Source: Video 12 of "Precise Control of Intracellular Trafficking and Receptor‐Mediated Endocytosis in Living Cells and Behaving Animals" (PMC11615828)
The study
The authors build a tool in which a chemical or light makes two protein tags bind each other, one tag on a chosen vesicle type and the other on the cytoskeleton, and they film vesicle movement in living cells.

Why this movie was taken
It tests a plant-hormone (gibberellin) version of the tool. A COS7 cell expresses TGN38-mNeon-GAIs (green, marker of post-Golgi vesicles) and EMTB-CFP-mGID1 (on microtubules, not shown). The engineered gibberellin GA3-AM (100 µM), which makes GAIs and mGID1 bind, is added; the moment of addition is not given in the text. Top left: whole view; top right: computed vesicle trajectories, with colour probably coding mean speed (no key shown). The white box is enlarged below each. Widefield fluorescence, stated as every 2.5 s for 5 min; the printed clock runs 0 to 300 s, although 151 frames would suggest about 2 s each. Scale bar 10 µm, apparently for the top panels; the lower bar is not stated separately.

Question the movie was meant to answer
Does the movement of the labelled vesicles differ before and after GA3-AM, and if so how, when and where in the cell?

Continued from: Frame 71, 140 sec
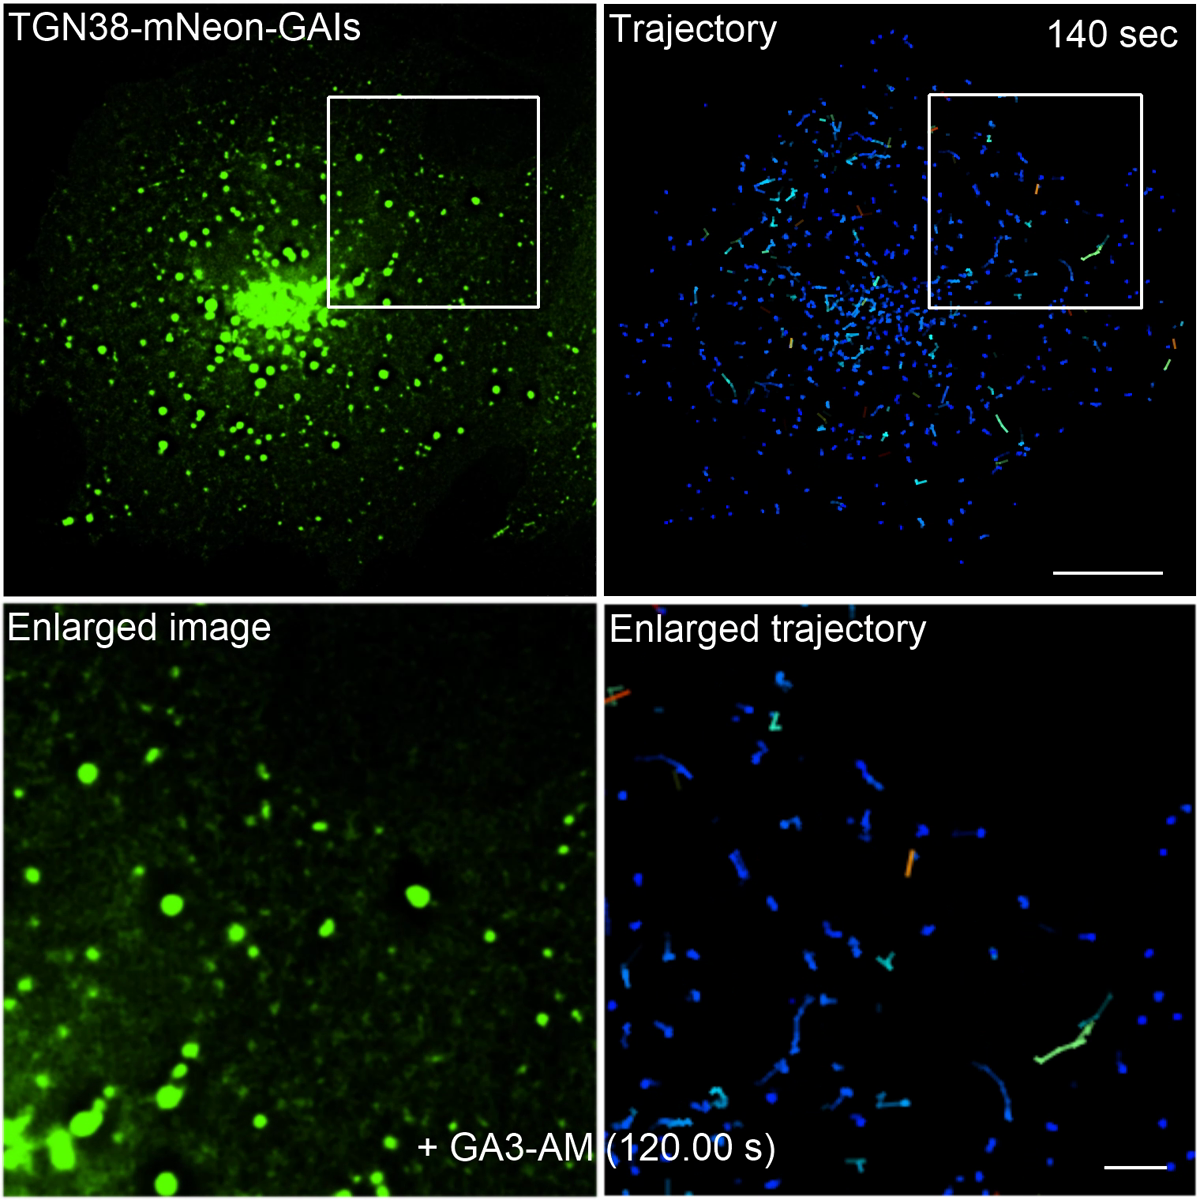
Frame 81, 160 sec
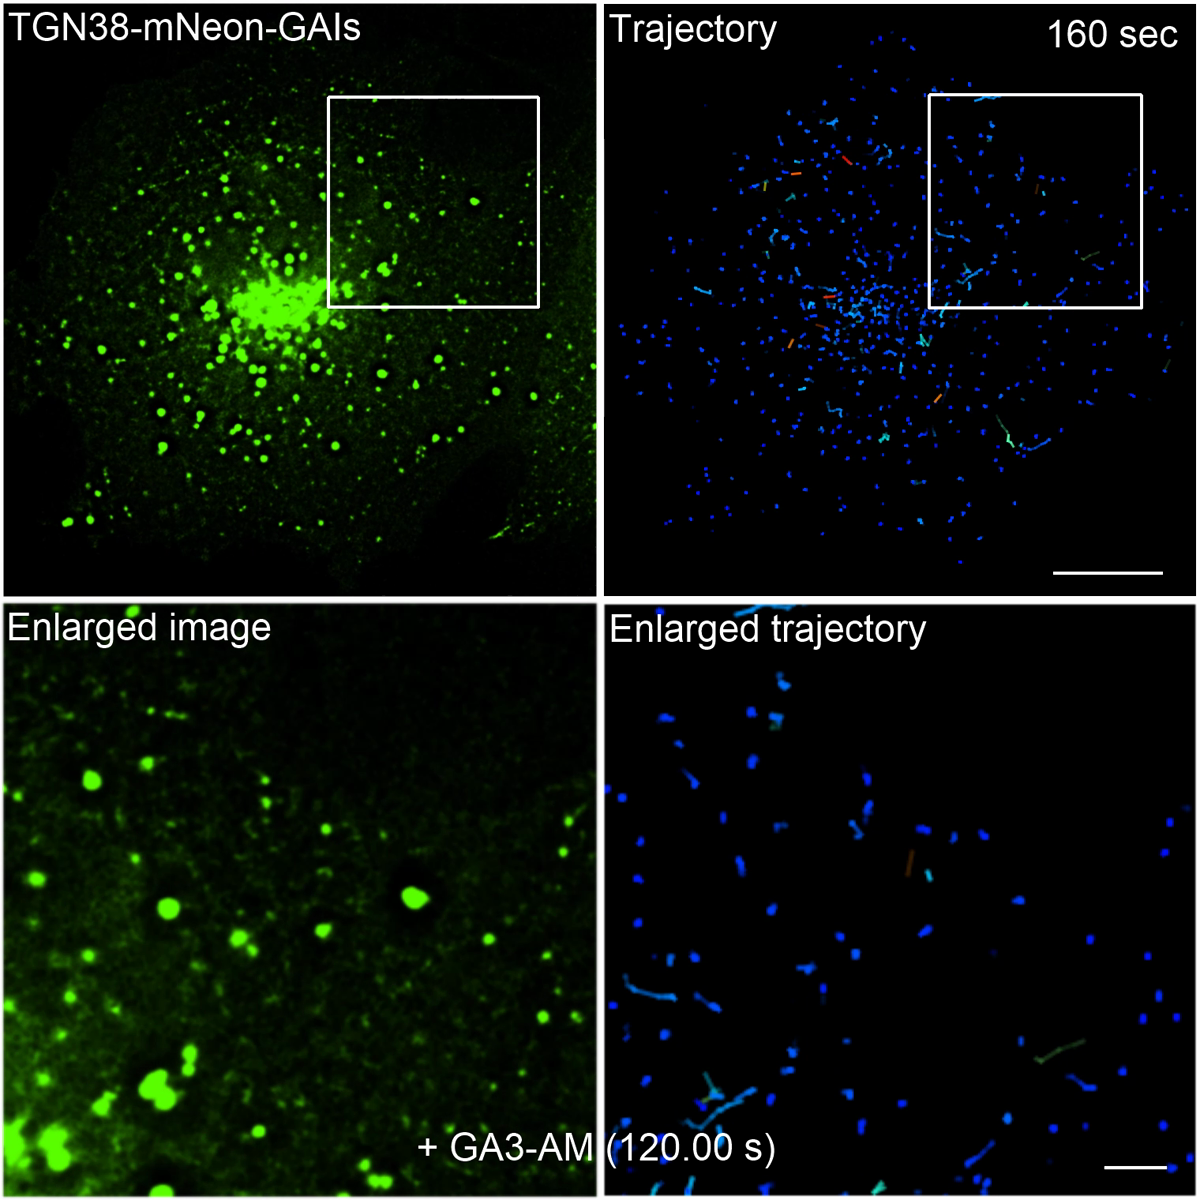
The brake now holds most of the cell's carriers, and fine TGN38-mNeon-GAIs membrane lines up in threads, as expected if GAIs–mGID1 bonds fasten it along microtubules. The typical carrier moves about 0.09 µm in 10 s, half its pre-drug value, and most trajectories have shrunk to dots in central and outer cytoplasm. In the enlarged region the large outer vesicle and most others shift less than about 0.3 µm in 20 s.

In the outer cytoplasm across the cell centre from the enlarged region, dim puncta and short segments join into several straight or gently curved rows by 148–160 s, some many micrometres long, where none stood out before the drug. The dim signal becomes stationary in every sector examined, which argues against a local focus change. Large vesicles, by contrast, stop largely where they were.

Capture is incomplete. Near the centre, a large vesicle travels about 2.4 µm outward, reaches another large one by 154–156 s and then hardly moves; contact, tethering or a motor run ending could each stop it. A smaller carrier steps about 0.8 µm at 148–150 s and settles by 154 s, and scattered fast tracks remain. One cell cannot exclude stress.

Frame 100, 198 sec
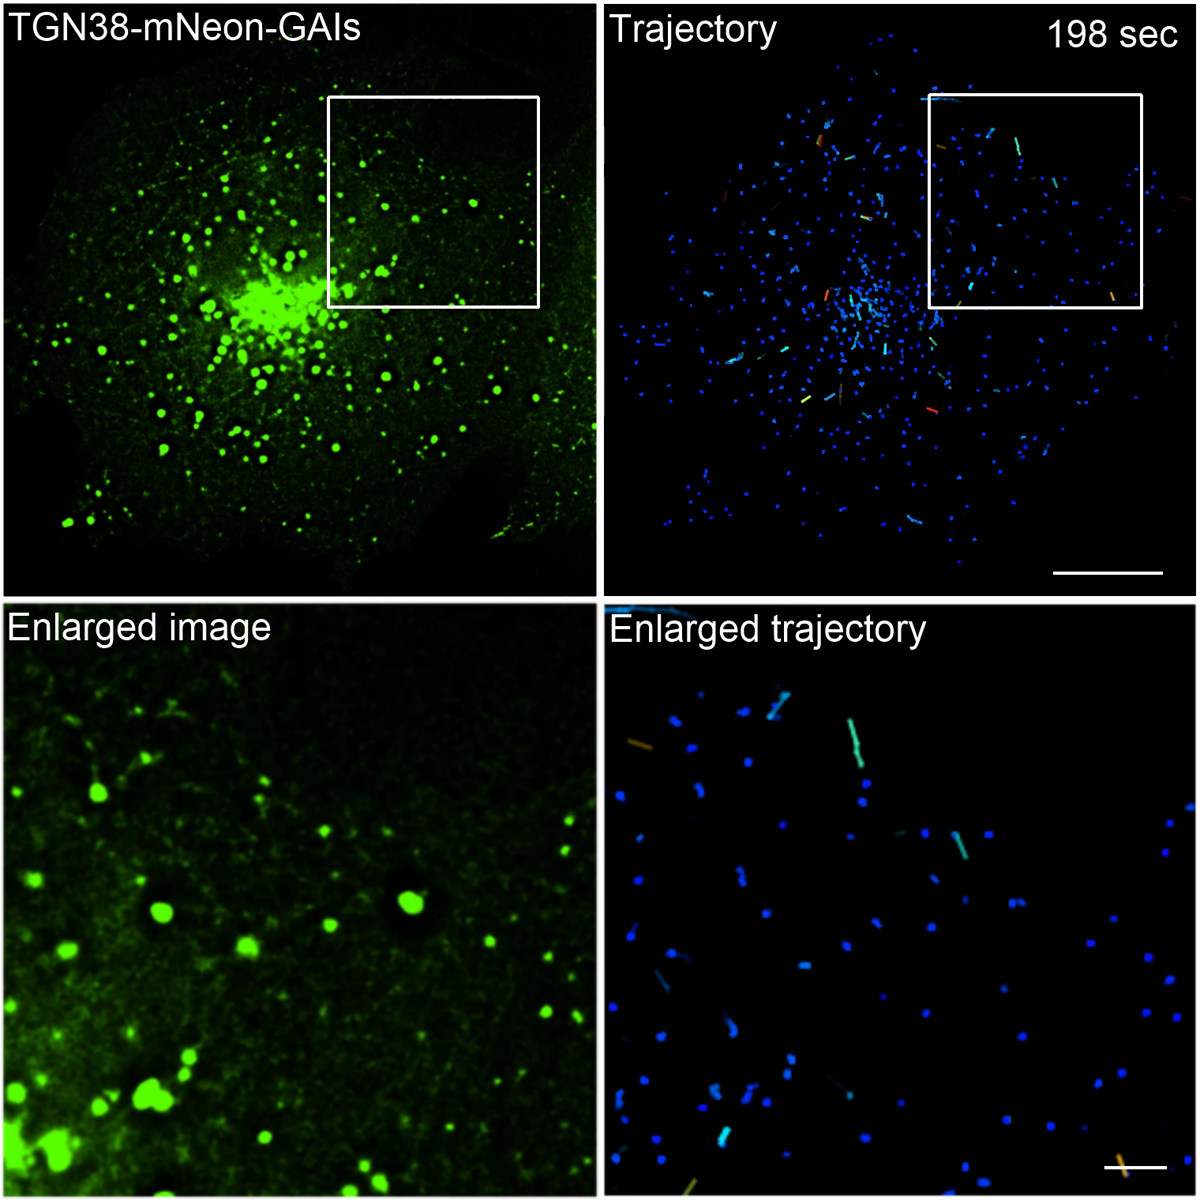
The cell's carriers remain restrained 40–78 s after GA3-AM addition, and fine TGN38 membrane now stays arranged in threads. That makes a chance lull less likely and supports GAIs–mGID1 bonds holding membrane along microtubules. The typical carrier moves only about 0.07 µm in 10 s, against 0.2 µm before the drug. The last long tracks from 160 s fade by 180 s and are hardly replaced. In the enlarged region, both isolated large vesicles shift only about 0.2–0.3 µm in 38 s.

The threads persist in the outer cytoplasm and brighten between the puncta that first marked them. Dim signal is now equally stationary in every sector, including the enlarged region, where threads are fainter.

Near the margin there, a large vesicle creeps about 0.5 µm inward and from about 184 s draws out a thin outward tail, which by 198 s reaches a small punctum. Membrane zipping onto a microtubule through the new bonds, or a motor pulling held membrane, could both do this.

Restraint is still incomplete. Two medium carriers converge over roughly 1 µm, mostly at 172–180 s, and stay as one body, so docking, fusion or overlap are all possible. A few short, fast tracks may be small carriers with too few bonds, or mislinked spots.

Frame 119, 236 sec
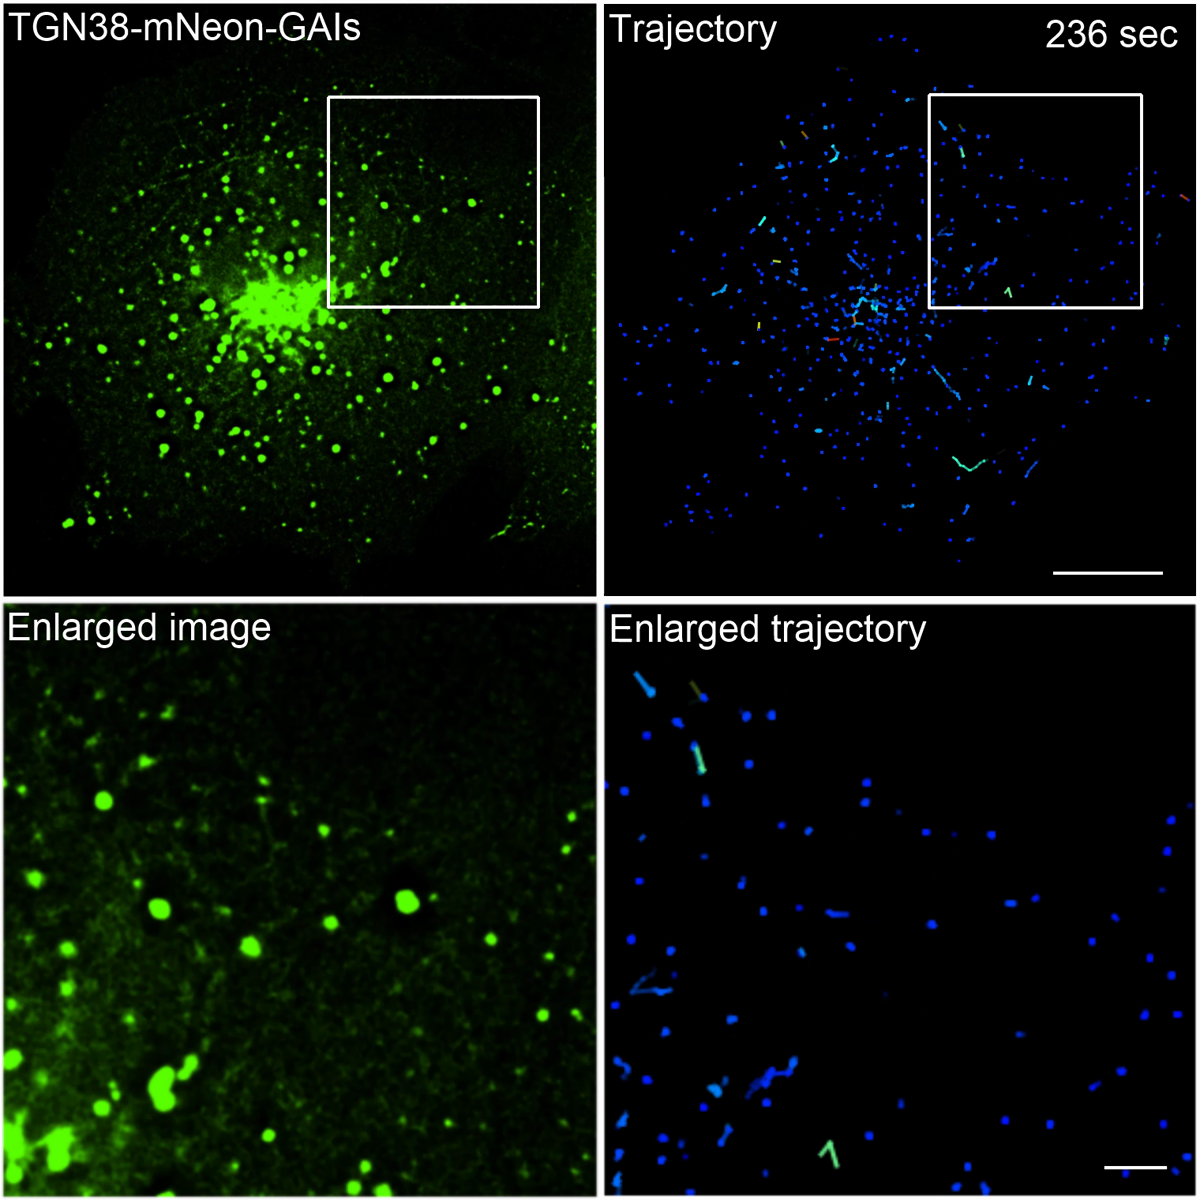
The brake on transport holds 78–116 s after GA3-AM addition, but it leaks. Most trajectories remain dots, the typical carrier moves about 0.065 µm in 10 s, and both isolated large vesicles in the enlarged region shift less than about 0.2 µm in 38 s, as expected if many GAIs–mGID1 bonds anchor each one to microtubules.

Some carriers still move. In the inner cytoplasm, one elongated body resolves into two vesicles about 0.9 µm apart by 204 s. They reach about 1.3 µm by 216 s, then the smaller swings sideways. They were therefore probably touching or overlapping, not fused. Closer to the centre, a large lobed body turns and shifts roughly 0.4 µm between 216 and 224 s, like a cluster pivoting on a partial attachment. Elsewhere, two tracks of about 3–4 µm appear by 230 s, so some motors still win, perhaps where bonds are few.

The threads in the outer cytoplasm stay put and look more continuous. The margin vesicle's tail thins, breaks into beads and partly separates from the vesicle by about 224–236 s, but the beads remain on the same line. That fits membrane held along a microtubule after the tube thinned or broke, better than a tube simply retracting.

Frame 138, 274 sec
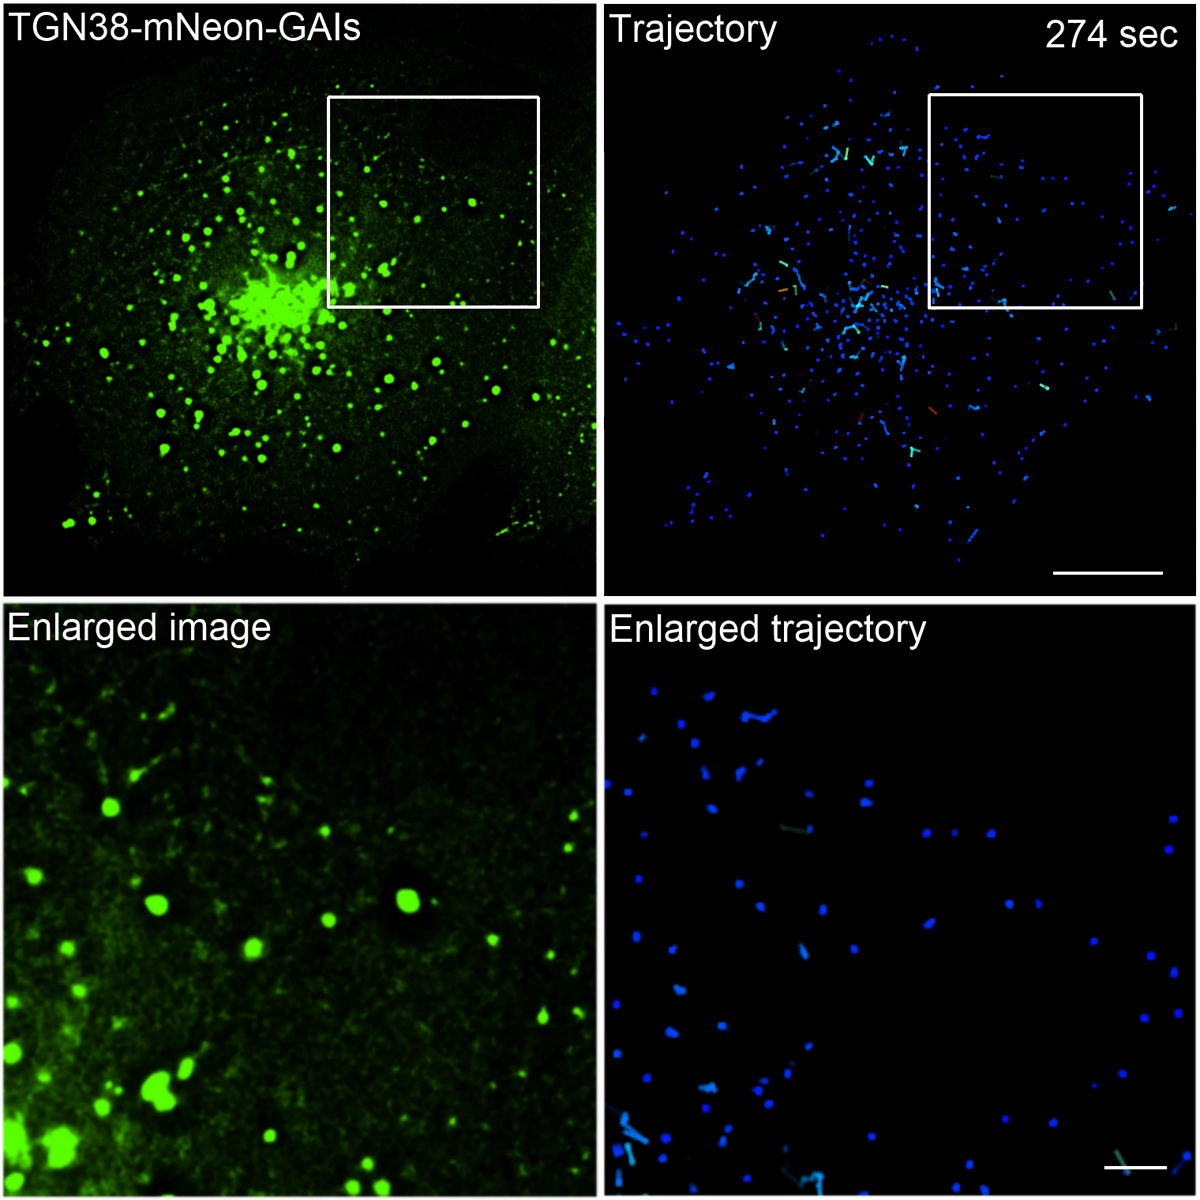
GAIs-mGID1 bonds probably still hold most carriers against their motors 116-154 s after GA3-AM addition. The two tracks of 3-4 µm noted at 236 s fade by 256 s, and nothing comparable replaces them. The two isolated large vesicles in the enlarged region shift less than about 0.2 µm in 38 s, whereas before the drug the outer one could run 1.8 µm in 10 s.

Fine membrane remains laid out in threads. The longest, in the outer cytoplasm across the centre from the enlarged region, is now a nearly continuous curve of roughly 15 µm, suggesting that membrane has gathered along one microtubule or bundle. The beaded line outward of the margin vesicle is still present and brighter. Beside it, a punctum creeps about 0.5 µm inward and from about 256 s trails a clear outward tail, as if a motor stretched it against a tether; ordinary tubulation would look alike.

What else moves looks like small motion around a partial anchor. The large lobed body near the centre changes outline without travelling, and its elongated small neighbour is resolved apart from it by 274 s. Short, fast tracks persist, so restraint is incomplete. Large vesicles stay dispersed, held in place, while the fine membrane forms the rows.

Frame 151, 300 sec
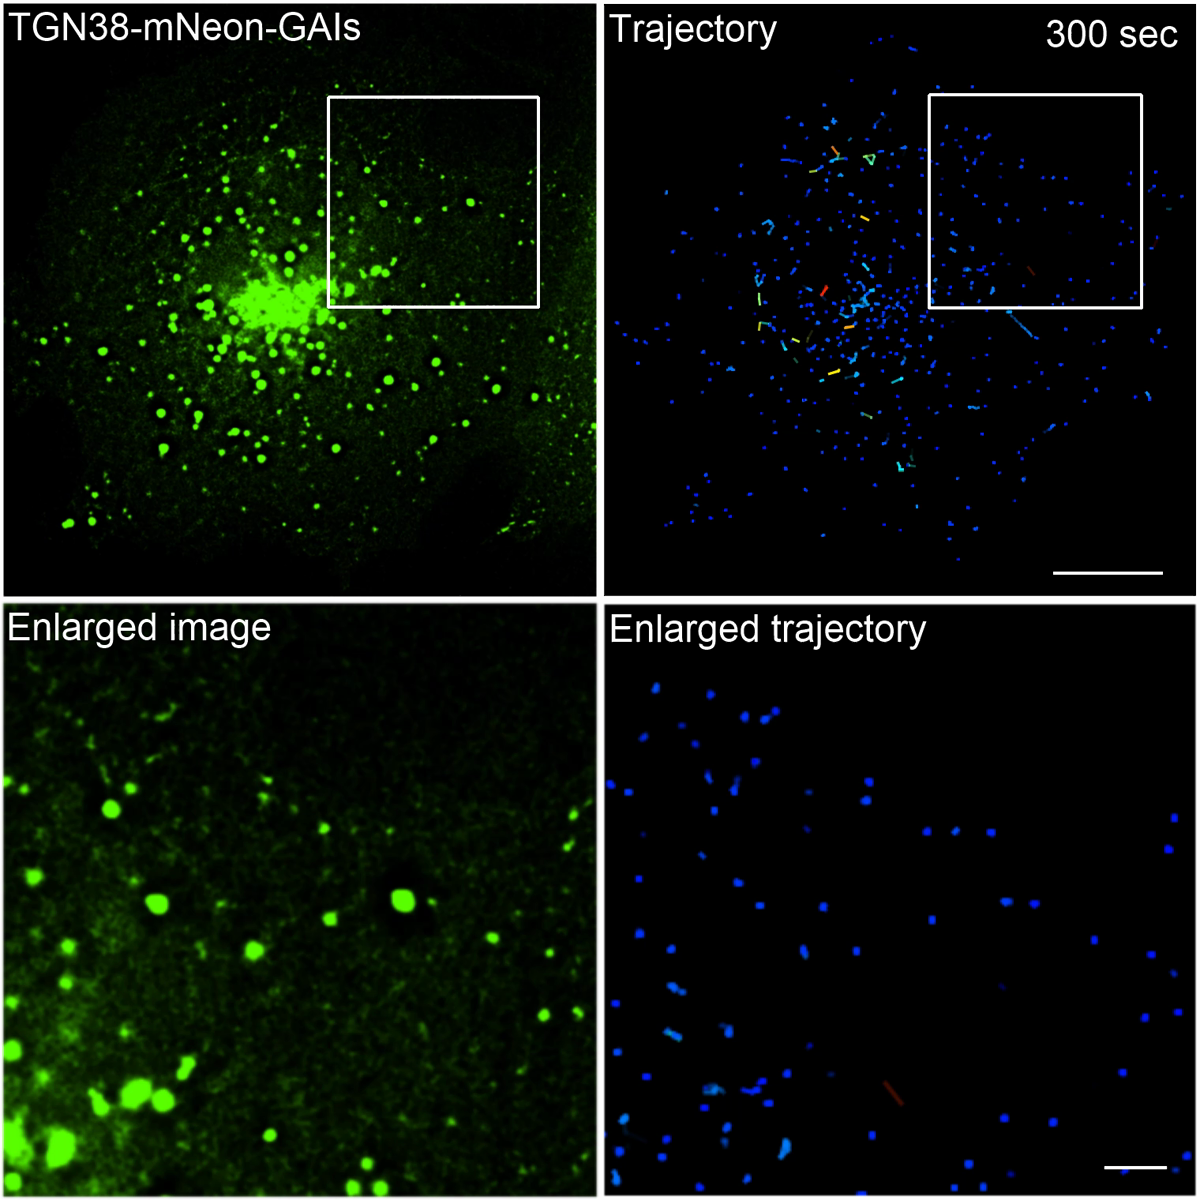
GAIs–mGID1 bonds probably still restrain most carriers three minutes after GA3-AM addition, with no measurable recovery. The typical carrier moves under 0.06 µm in 10 s, less than a third of its pre-drug value, and both isolated large vesicles in the enlarged region shift less than about 0.2 µm in 26 s. More short, fast tracks are drawn in the inner cytoplasm by 296–300 s, but vesicles followed there do not speed up, so mislinking in the crowd is the likelier cause. One track of about 3 µm forms farther out, so an occasional motor may still win.

The large lobed body holds together until about 296 s, then resolves into two round vesicles about 0.9 µm apart by 300 s, so it was probably a cluster. The margin punctum pulls away from its tail by 282 s and settles about 0.4 µm farther inward, while the tail's outer part stays behind as a bright segment. The beaded line above the neighbouring large vesicle also persists, as membrane fixed to a microtubule would.

Overall, movement falls within about 20 s of the drug and stays low. Large vesicles stop where they are, while fine TGN38 membrane forms stationary threads. Tethering is the best explanation, but this single cell has no untagged or vehicle control.

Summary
This COS7 cell ships TGN38-mNeon-GAIs carriers between a central cluster, probably the TGN, and its periphery. Kinesin and dynein probably supply the drive; neither they nor the microtubules are imaged. GA3-AM should release GA3 inside the cell and let microtubule-bound mGID1 grip GAIs on the vesicles, opposing those motors.

Before the drug (0–120 s), carriers paused, ran and reversed independently, with runs commonly at 0.2–0.8 µm/s, while many edge puncta barely moved. One large outer vesicle crept, ran 1.8 µm outward at 86–96 s, then nearly stopped from about 100 s, before addition.

GA3-AM goes on at 120 s. Movement falls across the cell within 10–20 s and is close to its new low by about 160 s, where it stays to 300 s. Large vesicles stop where they are. Fine, dim TGN38 membrane instead becomes stationary and, from about 130–160 s, forms threads, clearest in the outer cytoplasm across the cell centre from the enlarged region. They persist to the end.

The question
Yes, movement differs. The typical distance a followed carrier covers in 10 s drops from about 0.2 µm to 0.06 µm, and the share covering more than 1 µm falls from 3–4% to under 1%. The decline starts about at addition, with a time constant near 16 s. It occurs at every distance from the centre; even the slow outermost puncta roughly halve their movement. Late fast tracks are drawn mostly nearer the centre, but followed vesicles there are no faster, so crowding may mislink them.

The movie answers whether, when and where for this cell, and partly how. Threads forming as motion stops point to membrane bound along filaments, which a general loss of motor activity need not produce. Companion movies support this: with the rapamycin version of the tool and a microtubule-bound tau anchor, TGN38 membrane also stops and forms a thread network (Supplemental Video 8), whereas DMSO, or rapamycin without the vesicle tag, leaves TGN38 carriers moving (Video 5). GA3-AM also slows lysosomes tagged with GAIs (Video 13). Here microtubules are not shown, and this GA3-AM movie has no vehicle or untagged control, so a drug side effect is not formally excluded.

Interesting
1. Large vesicles and fine membrane respond differently: vesicles freeze in place, while dim membrane forms threads, one nearly continuous over about 15 µm by 274 s. Small carriers may be caught along microtubules, and tubules may zip onto them; in purified systems, membrane can spread along microtubules through weak linkers without motors (PMC7090928). Confidence: high that threads form after the drug, moderate that they follow microtubules, low on how. Test: image EMTB-CFP-mGID1 alongside, and repeat after nocodazole.

2. After the drug, two vesicles near the margin drew out thin outward tails, from about 184 and 256 s. Each vesicle later parted from part of its tail, but the outer segments stayed on the same line. Motors may pull tubules from anchored membrane, or membrane may adhere along a microtubule; ordinary tubulation could look alike. Confidence: moderate that the tails are real, low on cause. Test: count tails with and without GA3-AM using super-resolution imaging, then inhibit kinesin or dynein.

3. Large vesicles repeatedly touched and later separated, before the drug (to 126 s) and after it (204 and 300 s). Docking without fusion, perhaps through contact tethers, is possible, as is overlap in depth. Confidence: moderate that several did not fuse, low that they docked. Test: three-dimensional imaging and a two-colour content-mixing assay.

